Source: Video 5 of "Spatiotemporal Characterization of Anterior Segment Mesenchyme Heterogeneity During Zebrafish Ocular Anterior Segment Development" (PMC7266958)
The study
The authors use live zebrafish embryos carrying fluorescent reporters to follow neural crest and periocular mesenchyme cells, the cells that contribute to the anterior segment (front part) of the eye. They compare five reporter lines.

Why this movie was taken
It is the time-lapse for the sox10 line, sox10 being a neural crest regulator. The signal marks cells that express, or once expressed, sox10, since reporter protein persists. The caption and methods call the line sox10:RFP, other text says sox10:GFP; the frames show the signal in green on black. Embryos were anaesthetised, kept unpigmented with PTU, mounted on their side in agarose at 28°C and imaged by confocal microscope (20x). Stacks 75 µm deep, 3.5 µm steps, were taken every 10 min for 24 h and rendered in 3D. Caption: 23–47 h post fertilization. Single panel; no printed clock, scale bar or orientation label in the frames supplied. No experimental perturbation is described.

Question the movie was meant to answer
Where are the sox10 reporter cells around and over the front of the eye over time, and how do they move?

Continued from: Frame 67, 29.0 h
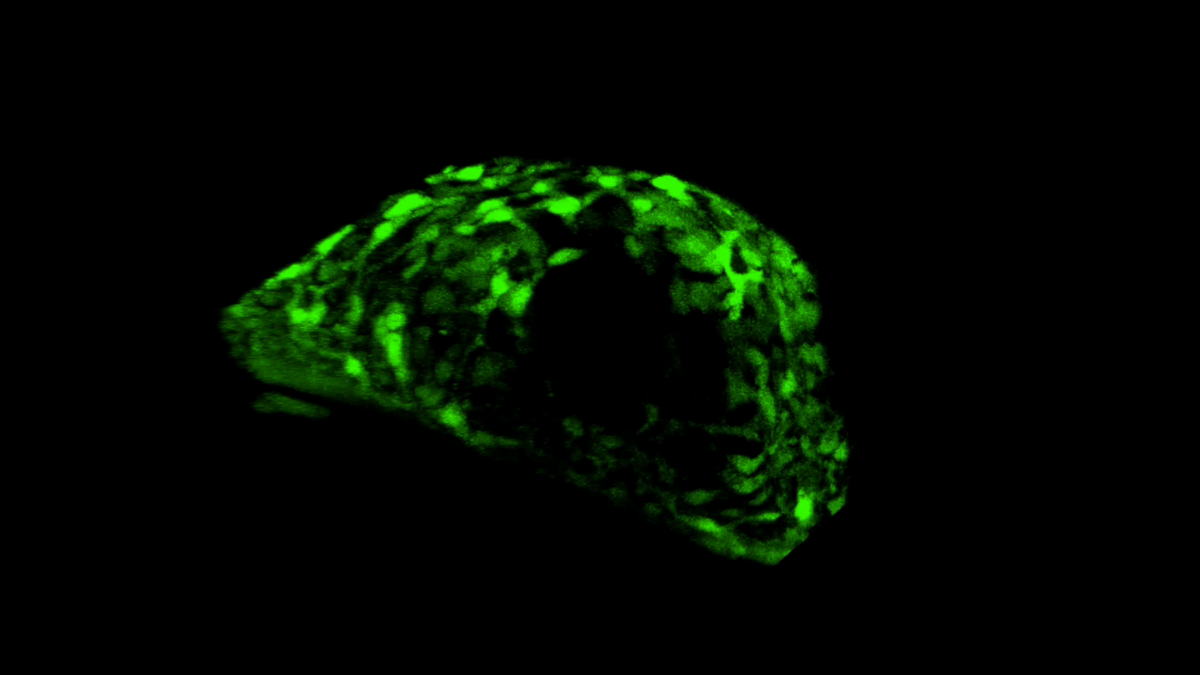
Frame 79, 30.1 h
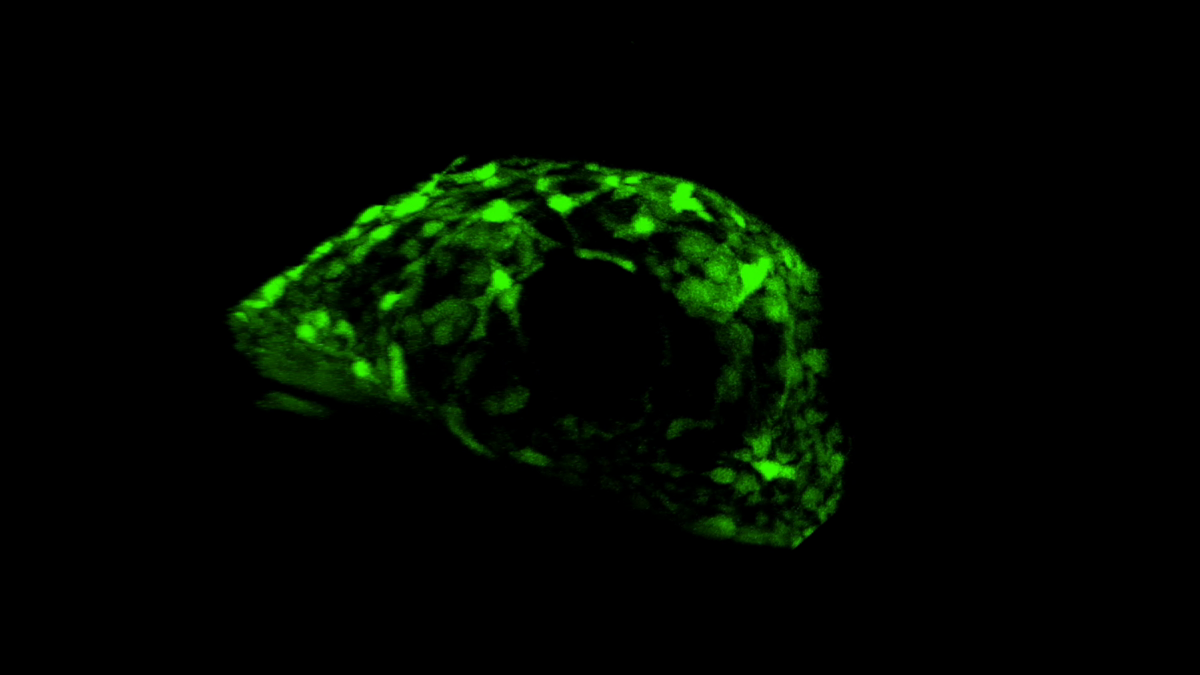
The crest cells have made their clearest sustained advance so far, but along the edge of the empty centre rather than over it. On the upper rim, the small spindle grows a thin leading process and then brings its body forward, so both its ends have moved away from the dense mass. A fine thread runs toward it from a collar cell, perhaps a lingering contact. Beside the mass, two cells put out slender processes along the same rounded border. Both behaviours strengthen the case for guidance by the lens or optic cup.

At the lower corner, most of the tapered fingers give way to rounded cells and one bright, star-shaped cell, weakening my proposed second inward route. One dim process there has nevertheless been followed by a curved cell further in, probably its own body moving forward. Above, the branched cell closes its gap and pulls back toward the collar.

Along the lower rim, a separate cell emerges beyond the mass, probably having crawled from it.

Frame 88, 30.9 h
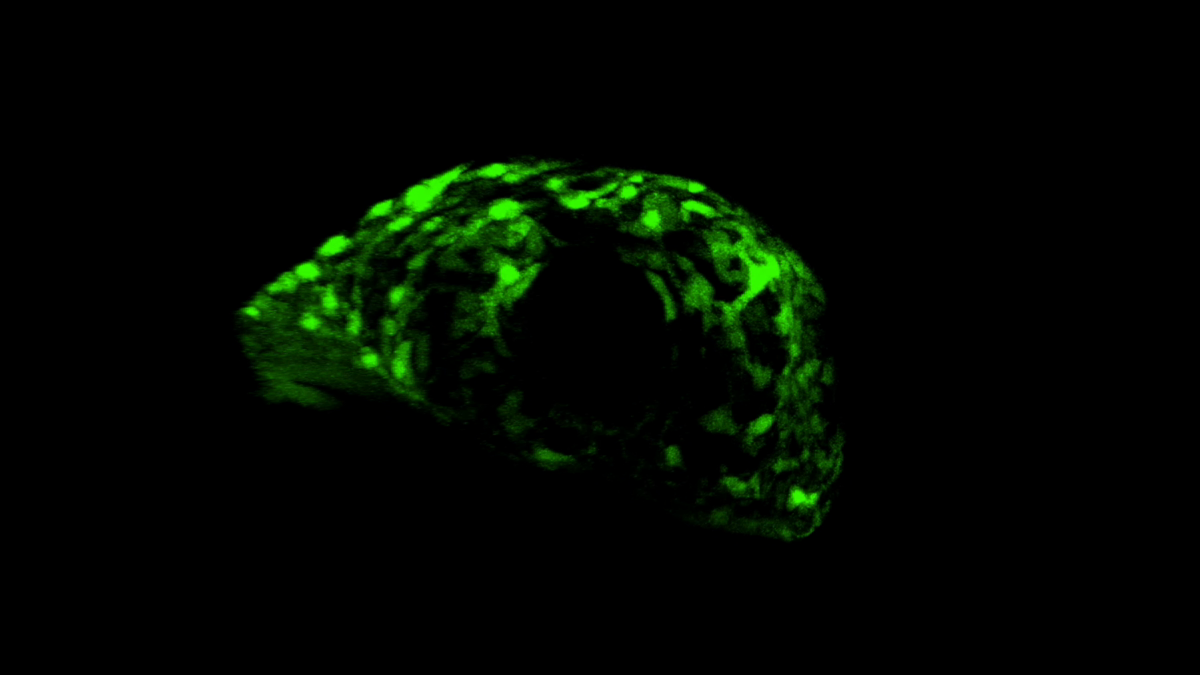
The leading crest cell keeps crawling the same way, circling the edge of the empty centre rather than crossing it. The spindle on the upper rim first stretches into a long, thin form, then shortens about one body length further along, now turned to match the border's bend. Extending the front and then drawing up the rear is typical of mesenchymal crawling. The steady turning further supports guidance by the lens or optic cup margin, and the fine thread behind it is no longer visible, so it probably travels alone.

Opposite the dense mass, broad, rounded cells give way to narrower, branched ones with dark gaps between them, and a bright cell extends a long arm toward the centre. This suggests a packed group loosening, though a depth shift could contribute.

At the lower corner, the star-shaped cell becomes compact and lies further from the eye. The curved cell I read as advancing is now replaced by a compact cell closer to the rim, so that inward advance was not sustained. Reporter signal across this corner falls by nearly half, while the upper rim keeps its brightness, so its cells are losing reporter, leaving, or sinking out of view.

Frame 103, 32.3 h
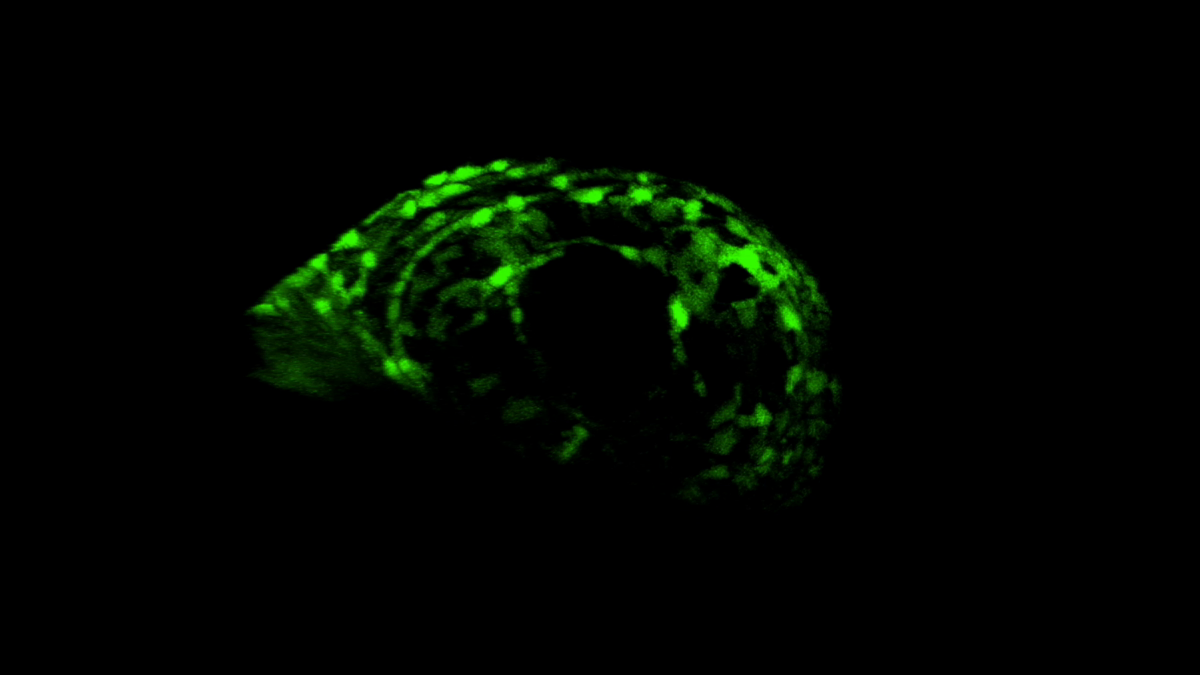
The crest cells are beginning to encircle the empty centre by sending processes along its border from several places. The migrant on the upper edge turns back: it puts a thin process toward the dense mass, draws its body after it, then extends a longer process that appears to meet one from beside the mass, forming a continuous arc by 32.3 h. It reverses while staying on the same track.

Another cell reaches the opposite flank. A long, beaded process appears there at 31.8 h, and a bright cell body then moves from the collar to the border and down along that path. This front-first order fits a mesenchymal cell feeling out a route before hauling its body forward. A beaded strand also descends the border beside the mass. Shared use of one smooth, curved boundary strengthens the case for guidance, probably by the lens margin.

On the lower rim, a cell sends a thin process toward the centre at 31.2 h and withdraws it within about half an hour, its body staying put. At the lower corner, the loose mesh loses about two-thirds of its remaining signal while the upper rim loses about a fifth. Uniform bleaching would not be so uneven; reporter turnover, departure or loss of depth could be. Within the mass, cells again align in a longer, concentric arc. No cells have visibly crossed the centre.

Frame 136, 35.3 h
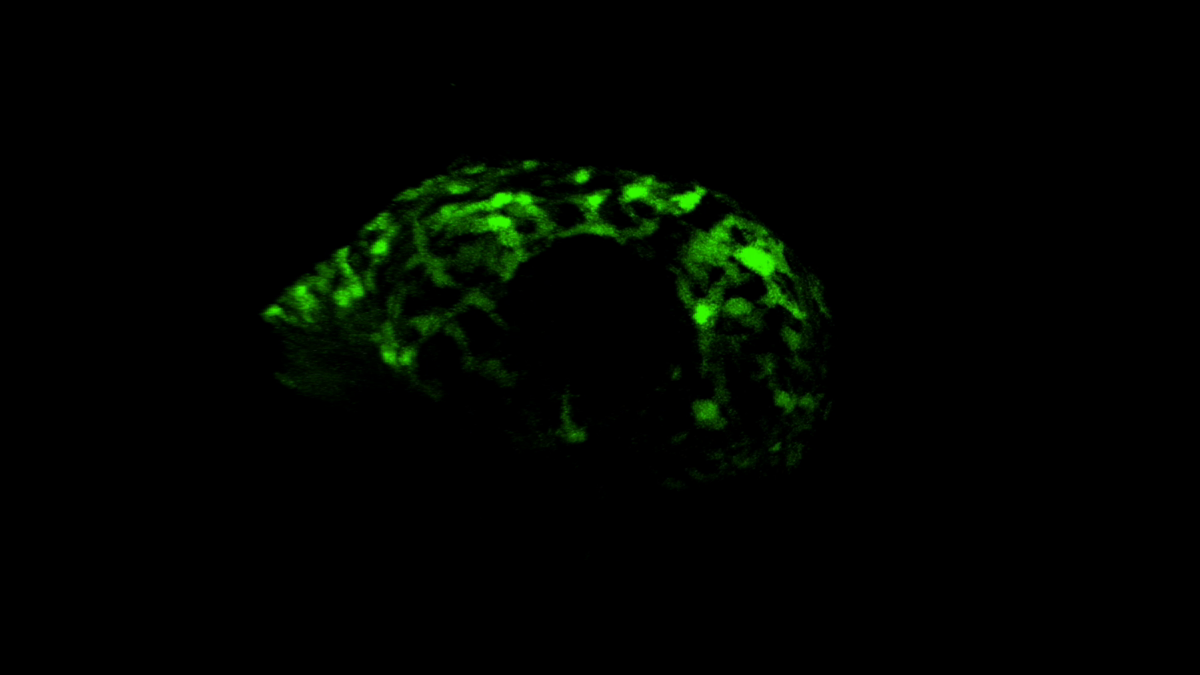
The crest cells are linking into an open network around the empty centre. Beside the dense mass, the long concentric strands have given way by 35.3 h to branched, interconnected cells, and along the upper edge collar cells join the border arc through short spokes. This fits streaming mesenchyme becoming a contact-linked mesh, though its links still change: the arc tapers away from the opposite flank, swings across to join it at 34.5-34.8 h while losing its hold on the mass, then parts from it as it links back toward the mass.

Cells on both flanks pull in before reaching out again. Beside the mass, the beaded strand contracts by 32.8 h into a compact cell standing alone on the border, which then spreads and rejoins its neighbours. On the far flank, the bright cell withdraws its beaded process by 32.8 h, stays compact, then sends a dim strand down the border from about 34.8 h; its body makes no net advance.

From the lower rim, one cell again sends a thin process toward the centre, held since about 32.5 h. Entry near the optic fissure is possible, and crest cells use that route in zebrafish (PMC7785809), but orientation is unknown and its body has not followed. The centre remains empty.

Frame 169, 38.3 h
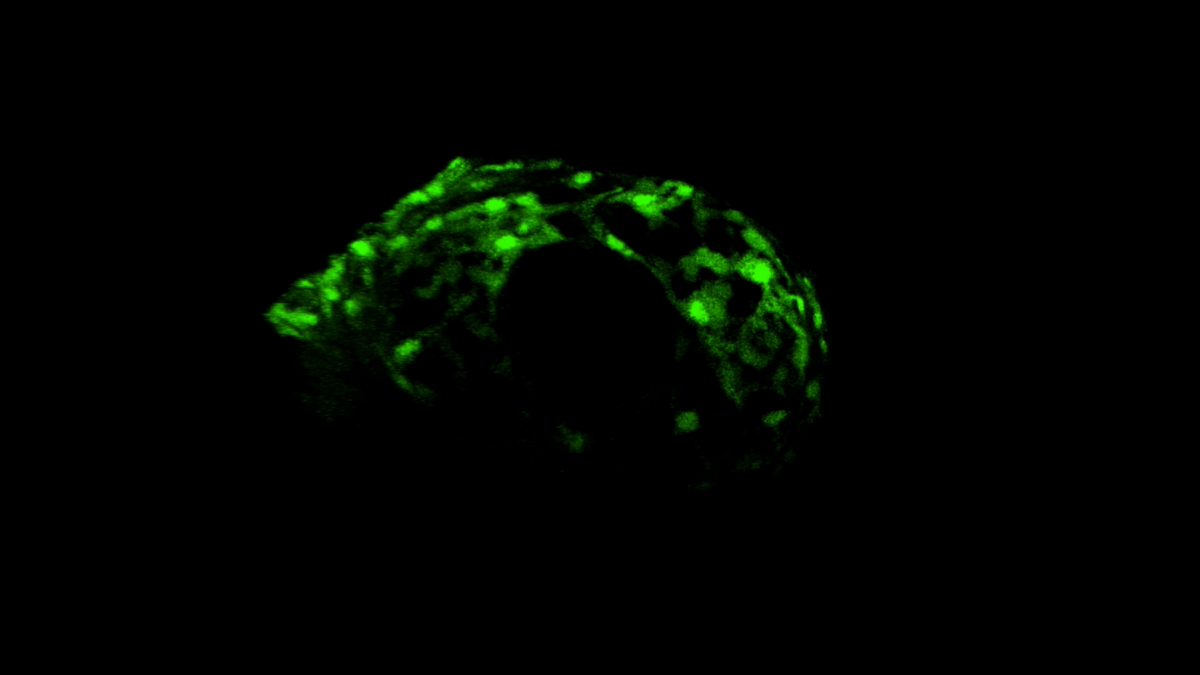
The crest cells rebuild their bridge along the upper edge of the empty centre, this time by one cell crawling into the gap. The arc first retracts toward the dense mass, leaving a bright, compact cell on a spoke by 36.8 h. From 37.3 h that cell, or one very close to it, lies on the border with a thin process aimed at the opposite flank. Its body follows as a spindle, and by 38.3 h the process appears to reach the bright flank cell. Front-first extension along the same curve again favours guidance by the lens or optic cup edge.

At the eye margin beside the mass, one crest cell prepares to leave the rim. Of two bright cells lying side by side there, one holds a long, straight process reaching inward over the eye from about 36.6 h, while the other stretches and slides along the margin, so the pair separates. This process points across the eye's face rather than around its edge. The mesh around it fades and breaks up, so its contacts have not lasted, although depth or dimming may contribute.

The flank cell stays put but loses its strand down the border by 37.3 h, leaving a rounded cell isolated below. The lower-rim cell's inward process tilts, then largely disappears without its body following, weakening the case for entry there. The centre remains empty.

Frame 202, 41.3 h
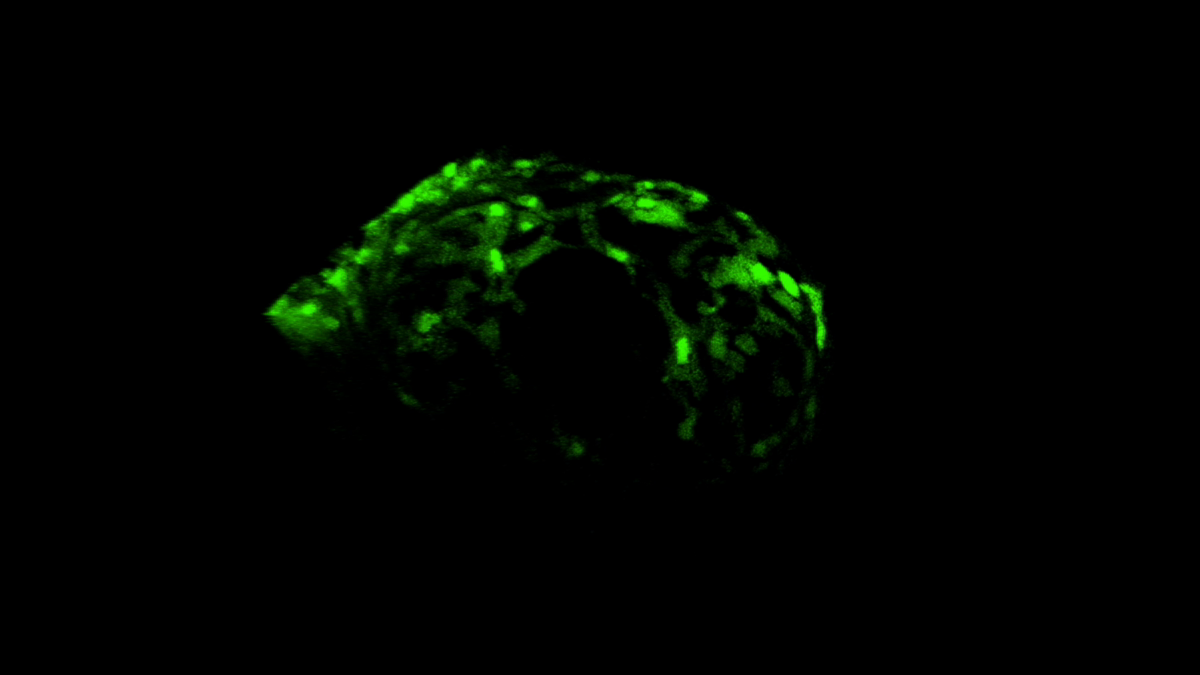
The crest cells are extending their ring down the far flank of the empty centre, now by moving a cell body rather than only a process. The bridge to the bright flank cell breaks by 38.8 h, is remade by a thin strand at 39.7-40.3 h, then parts again. Around that second break, the flank cell stretches along the border, and by 41.3 h its body lies about one cell length further down, with a long process trailing back toward the spindle. Release at the rear may have helped it crawl, but a faint thread links the two again by 41.0 h, so release is not clearly needed. Below it, the long-stationary rounded cell elongates toward it, perhaps to make contact.

Behind the flank, the mesh breaks into separate cells, and one probably divides. It draws in its processes at 40.5 h, becomes a smooth, bright sphere by 41.0 h, and at 41.3 h two smaller bodies lie on either side of where it stood, as expected of mitotic rounding and cleavage. Another cell rounds up nearby at 39.9-40.2 h but stretches out again undivided.

Beside the mass, the cell with the inward process pulls its body a short way along it by 39.1 h, clearing the eye margin, then holds still with a broad, dim skirt. An arm from another cell there reaches the arc by a fine thread. None crosses the centre.

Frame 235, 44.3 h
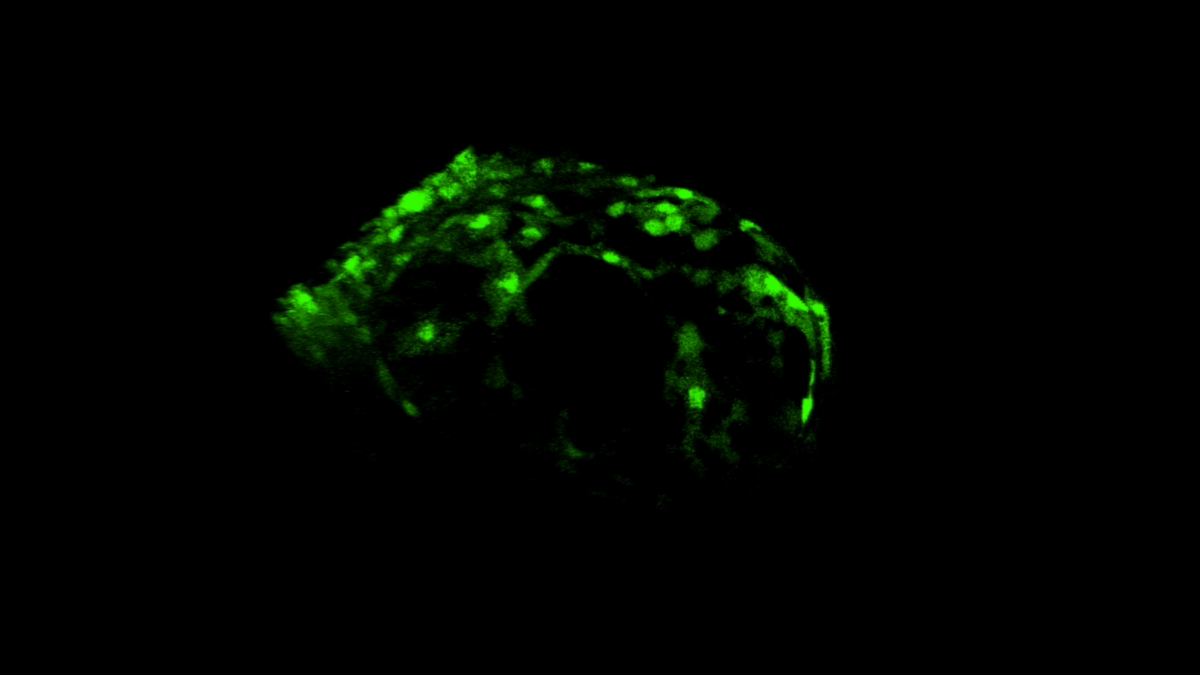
The crest cells are extending their ring further along the far flank while rejoining across the upper edge. The flank cell keeps crawling along the border: its bright core advances mostly by 43.7 h, ending more than one core length further on, and its thick trailing process shortens. A faint thread toward the spindle is still visible at 42.3 h, so the cell moves without wholly losing its rear contact. Its core turns crosswise as a bar from 41.8 h and swings back by 43.7 h, but the cell stays spread and no daughters appear, so it is probably changing direction or shape.

Beside the mass, the arm widens and joins the spindle by 42.3 h, and the link holds to 44.3 h, while the bright core of the arm cell begins to slide down its own side of the border. The spindle loses its spoke to the collar and sends its free end outward, meeting cells behind the flank by 44.3 h. It has probably exchanged one anchor for others.

Near the collar, a blocky cluster resolves into rounded cells, possibly through loosened adhesion. A spindle also advances along the outer rim. The centre remains empty.

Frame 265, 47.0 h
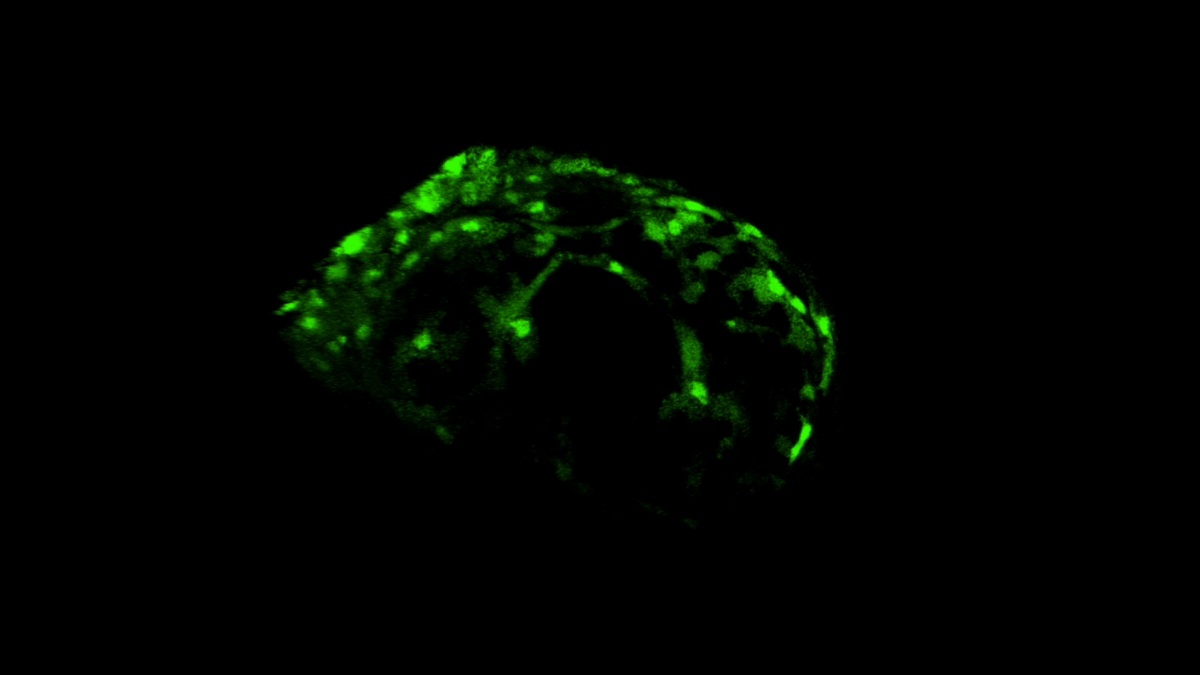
The crest cells end the movie with an open, still-changing ring: both sides of the empty centre have a cell on the border, but contacts between them keep breaking. Beside the dense mass, the arm cell pulls away from the spindle by 45.6 h, broadens into a wedge and then a star, and by 47.0 h has regrown a long arm toward it. Meanwhile its bright core slides nearly two core lengths down the border, so the cell moves while probing in several directions. The spindle also loses its contact behind the flank and again follows the border.

The flank cell halts and spreads branches sideways at its lower end, probably testing new footholds. On the outer rim, a spindle advances, shortens, then stretches forward again, fitting stepwise crawling.

No labelled cell has crossed the centre, presumably over the lens, by 47 h. Guidance by its margin is likely but untested, and unlabelled mesenchyme could be present there.

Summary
Sox10-reporter neural crest cells behave as mesenchyme: they extend processes, crawl, retract, and make and break contacts. At 23 h they form a thin collar around the optic cup, with a dense mass on one side. Much of the probing at 23-27 h is reversible. By 29 h labelled cells have nevertheless moved inward: on the rim opposite the mass their inner edge lies about a fifth nearer the centre, while the outer rim there stays put. Gains beside the mass are less secure, because the eye margin itself shifts outward as the eye grows or tilts.

From about 30 h, leading cells move along the centre's border, sometimes reversing. By 35.3 h they form an open, branched network. One cell leaves the eye margin beside the mass, moves a short way inward by 39 h and stays there to 47 h. Another crawls down the far border from about 40 to 44 h, and a third descends the near border from about 42 to 47 h. One cell behind the far flank probably divides: it rounds into a sphere by 41.0 h and two smaller bodies replace it at 41.3 h. At 47 h a few branched cells hold the border, while spindles line the outer rim.

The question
Partly answered. Labelled cells start around the eye (23.0 h), spread over its periphery from the upper rim and both sides (25.2-29.0 h), then occupy an incomplete ring around the centre (35.3 and 47.0 h). They move as individual cells with temporary links, more along the border than across it. None visibly crosses the centre, presumably over the lens; the companion foxd3 and lmx1b.1 movies also keep a dark centre. Other zebrafish work describes a second crest wave crossing the dorsal rim from about 22 h as single cells with filopodia-like contacts (PMC7323998); the upper-rim cells resemble it, but identity and orientation are not shown here.

Cell origins and numbers remain uncertain. The movie holds 89 distinct time points, which over 24 h means one about every 16 min, not every 10, so absolute timing and speeds are uncertain too. Dimming means missing signal does not prove missing cells.

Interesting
1. Cells repeatedly follow one smooth border (30-47 h). The lens edge may guide or exclude them. The behaviour is clear; the cause is moderately likely, since pax6a/b mutants, which lack a lens, keep this crest clustered at the dorsal rim, and removing or adding a lens alters the anterior segment (PMC7323998). Label the lens and matrix, displace the lens and track the cells.

2. Border cells change from spindles to branched cells with bright cores and dim, broad surroundings, and the cell that moved inward beside the mass looks the same (39-47 h). They may be flattening as they settle, with the core a thick cell body or nucleus. Confidence is moderate for the shape change and low for settling, since the border cells still move. Use membrane and nuclear labels with later corneal and iris markers.

3. The lower corner loses over 90% of its signal by 33 h, while the upper rim loses about 40% by 35 h and then holds steady, so uniform bleaching is an unlikely sole cause. Elsewhere, sox10 reporter production in ocular crest stops by about 20 h and little reporter is left at 40 h (PMC7323998), so turnover of old protein is a better guess than new sox10 shutdown; departure or depth could add. Foxd3-labelled cells do occupy the lower border late in the companion movie. Photoconvert lower-rim cells and follow them with a permanent lineage label.

